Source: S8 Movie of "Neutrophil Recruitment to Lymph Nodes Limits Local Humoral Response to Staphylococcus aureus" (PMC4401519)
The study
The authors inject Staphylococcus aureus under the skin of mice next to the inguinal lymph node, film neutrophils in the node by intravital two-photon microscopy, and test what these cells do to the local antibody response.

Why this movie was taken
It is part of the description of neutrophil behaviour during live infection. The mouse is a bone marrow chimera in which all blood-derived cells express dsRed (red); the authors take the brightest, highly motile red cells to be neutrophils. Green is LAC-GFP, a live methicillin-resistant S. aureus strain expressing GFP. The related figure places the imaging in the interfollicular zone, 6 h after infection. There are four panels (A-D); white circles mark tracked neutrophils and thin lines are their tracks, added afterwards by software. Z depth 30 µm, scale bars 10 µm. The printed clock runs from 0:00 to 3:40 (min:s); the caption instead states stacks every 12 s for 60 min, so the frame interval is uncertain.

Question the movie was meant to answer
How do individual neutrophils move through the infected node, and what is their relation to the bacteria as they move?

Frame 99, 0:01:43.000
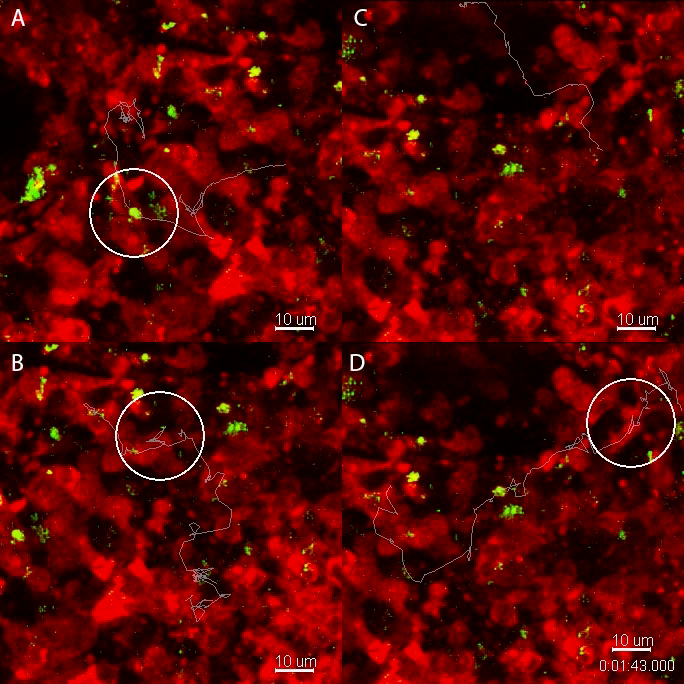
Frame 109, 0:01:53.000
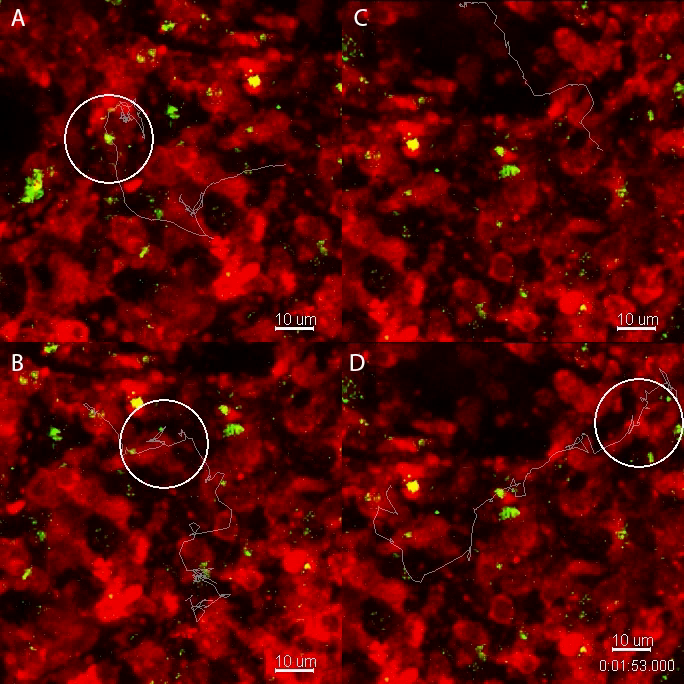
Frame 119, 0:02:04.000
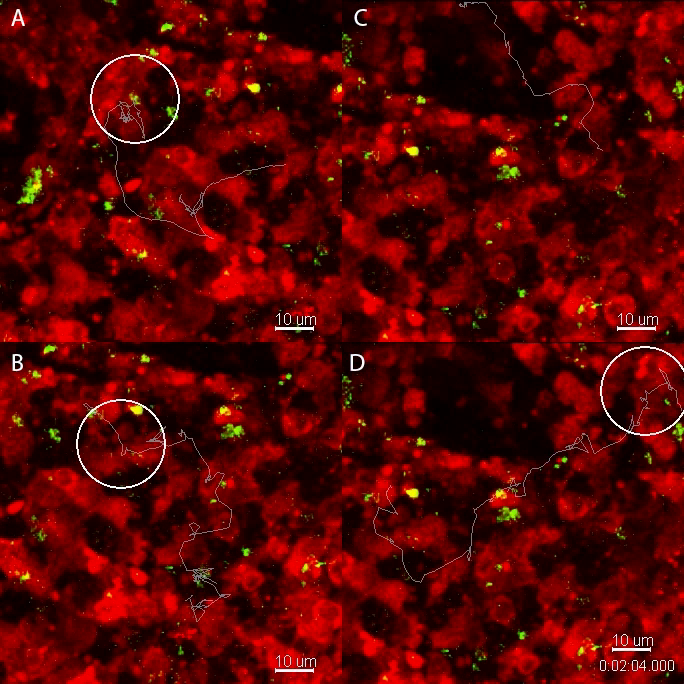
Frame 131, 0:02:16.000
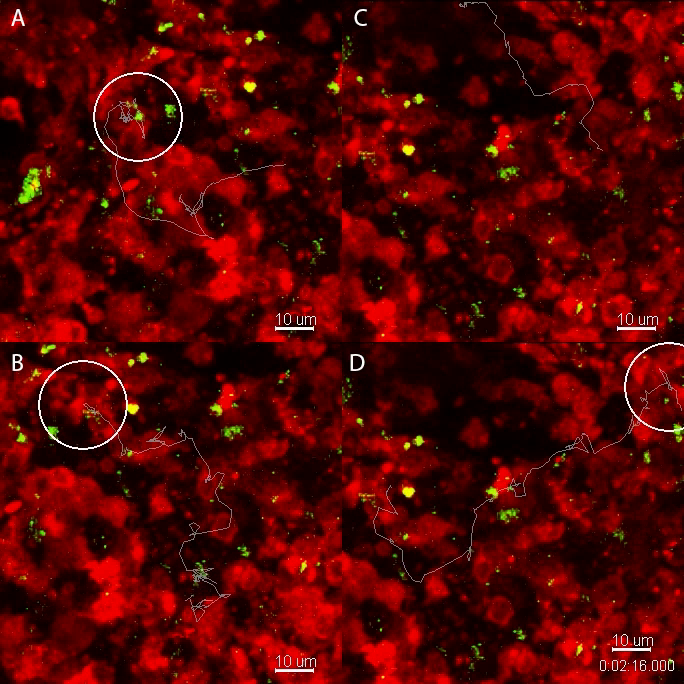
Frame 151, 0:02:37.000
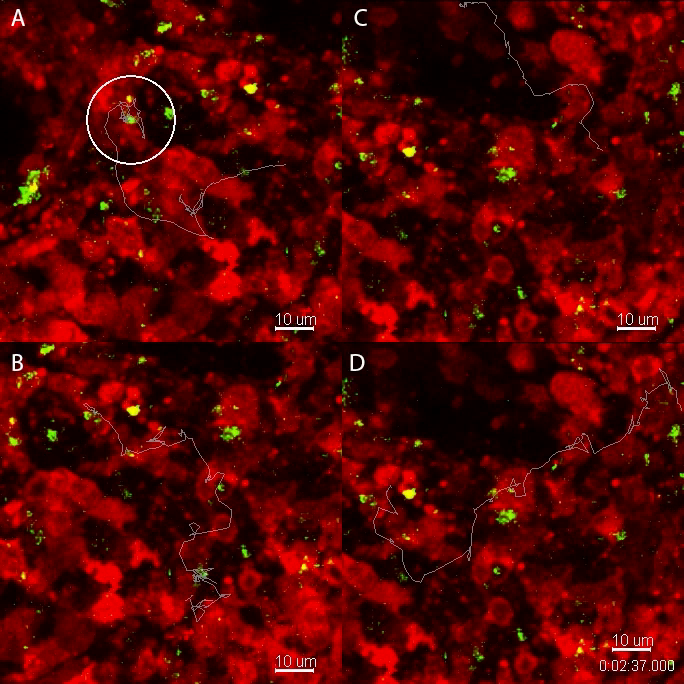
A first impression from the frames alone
A and B converge on opposite sides of one stationary bacterial deposit. Registering panels A and B on shared deposits suggests that the deposit A never closes on also lies near B's last position. A and B seem to be about 45 µm apart near frame 99 and about 20 µm apart by frame 131, one on each side of this deposit and each roughly 8-12 µm from it. They are the two cells with evidence of having carried bacteria, although B's carriage was no longer supported by then. Both then moved little. Inference: they may have been drawn to a shared source of chemoattractant, from the deposit or from an unseen host cell, that stops them short of contact. Neutrophils relaying signals to recruit one another is established elsewhere. Two cells could also converge by chance.

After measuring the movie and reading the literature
Two neutrophils near one bacterial clump: probably coincidence
Two tracked white blood cells do end up on opposite sides of one green bacterial clump, but one of them actually sits over a different clump and no wider gathering of cells was detected, so there is no good sign that this clump drew them both in.

In an infected lymph node, two tracked neutrophils, A and B, were said to close in on one stationary clump of fluorescent S. aureus from opposite sides and stop short of it. This is one event: one pair of the six possible among four cells that the authors chose.

What is seen. The panels are overlapping crops of one film. A and B are 45 µm apart at frame 99 and 18 µm at frame 131, when A is about 9 µm and B about 10 µm from the clump, roughly opposite each other. The stack is flattened over 30 µm, so real separations may be larger. A then stays almost still, but slightly further out, at 11-12 µm. B's circle disappears after frame 139, so whether B stayed is unknown.

Why the reading fails. B did not stop short of bacteria. In projection it lies over a different deposit, on average 1.6 µm away, about 11 µm from the supposed target, and that deposit was visible before B came. A's circle marks its cargo, and Fig 3E shows A as a long cell holding two bacterial spots, so no gap between A and the clump is shown either. Deposits are crowded: 36% of random positions lie as close to one as B did to this clump. When all four tracks are turned at random, some pair meets near some common deposit in 59% of trials, and A with B in 13%. Red cells show no excess flow toward the clump and no enrichment; the same measure detects a forming swarm in S2.

What speaks against me. Turning only the last part of the tracks gives 5.0% for any common deposit and 1.25% for this one, uncorrected for choosing it afterwards. A did head toward the clump. B's overlap with its own deposit is rare by chance, 1.4%, so B may have had a target of its own, or the tracking may have settled on a green spot. The flow measure missed a formed swarm in S3 and could not see a two-cell effect.

Conclusion, by inference: the clump is probably not a shared target. Chance proximity is likeliest, B going to its own deposit next. Attraction to the whole neighbourhood remains possible; its cause is untested, and nothing here bears on LTB4 or CXCR2. Swarming around bacteria in this node is in the source text, and collective migration and stop signals are published. Nothing new is established. The frame interval is unresolved, so I quote no speeds.

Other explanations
1. B goes to its own deposit (or the tracking software settles on that green spot) while A rests separately with its cargo: about 30%. For: mean 1.6 µm from a spot visible before B arrived; B's track rotated from frame 109 stays that close to any deposit in only 1.4% of trials. Against: 1 cell, chosen after looking, flattened depth, track ends at frame 139; A shows no such overlap with a deposit that was there beforehand (knot has no GFP before about frame 109).

2. Shared attractant from the focal deposit or an unseen host cell, i.e. a two-cell proto-swarm: about 8%. For: opposite-side geometry, falling A-B distance, A's heading, the 1.25% figure. The two deposits are only about 11 µm apart, so attraction to the neighbourhood is not excluded. Against: no detectable bulk inflow or enrichment; A drifts outward. D started 17 µm from the deposit, came to 12 µm and left to 94 µm, but earlier in the film. The flow test cannot see a two-cell effect, and missed the already formed S3 swarm.

3. A real stop short of contact: at most 2%. B is over bacteria. A's circle marks its green cargo, not the cell edge, and Fig 3E shows a long cell.

4. Panel misregistration or drift: under 1%, offsets constant to 1 px and deposit drift followed. Wrong depth matching: untestable.

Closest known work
Nearest: PMC4401519 (source, passages opened): neutrophils swarm and collect bacteria in the infected node. Same tissue, bacterium and behaviour class; this pair is not described.
PMC6881817 (opened, passages): after influenza vaccination, node neutrophils first patrol, then migrate collectively toward an area where cells begin to cluster. Same kind of behaviour as proposed, but many cells and no bacteria.
PMC7372224 (opened, passages): zebrafish wounds; neutrophil-derived LTB4 drives accumulation. Same proposed mechanism; different tissue, with signals measured.
PMC9038224 (opened, passages): review; GRK2-controlled desensitisation to LTB4/CXCL2 stops neutrophils at swarm sites, including in infected nodes.
PMC8298094 (search result only): swarms develop around a pioneer neutrophil.
Left as new: nothing established; only one unreplicated pair geometry.

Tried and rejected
Misregistration of A and B: rejected. Fixed-position distances could have hidden deposit drift: repeated with the deposit followed, conclusion unchanged. Radial red flow around the focal deposit and 12 others against grid controls: nothing unusual at the focal one. The same flow on the formed S3 swarm failed to detect it; on the forming S2 swarm it works. First flow and null script gave no output; rerun as checks. A separate bacteria-bearing cell leading A: Fig 3E outlines both spots as one long cell. Limits of the null: only 220 rotated sets stayed in the field, and rotation ignores tissue structure.

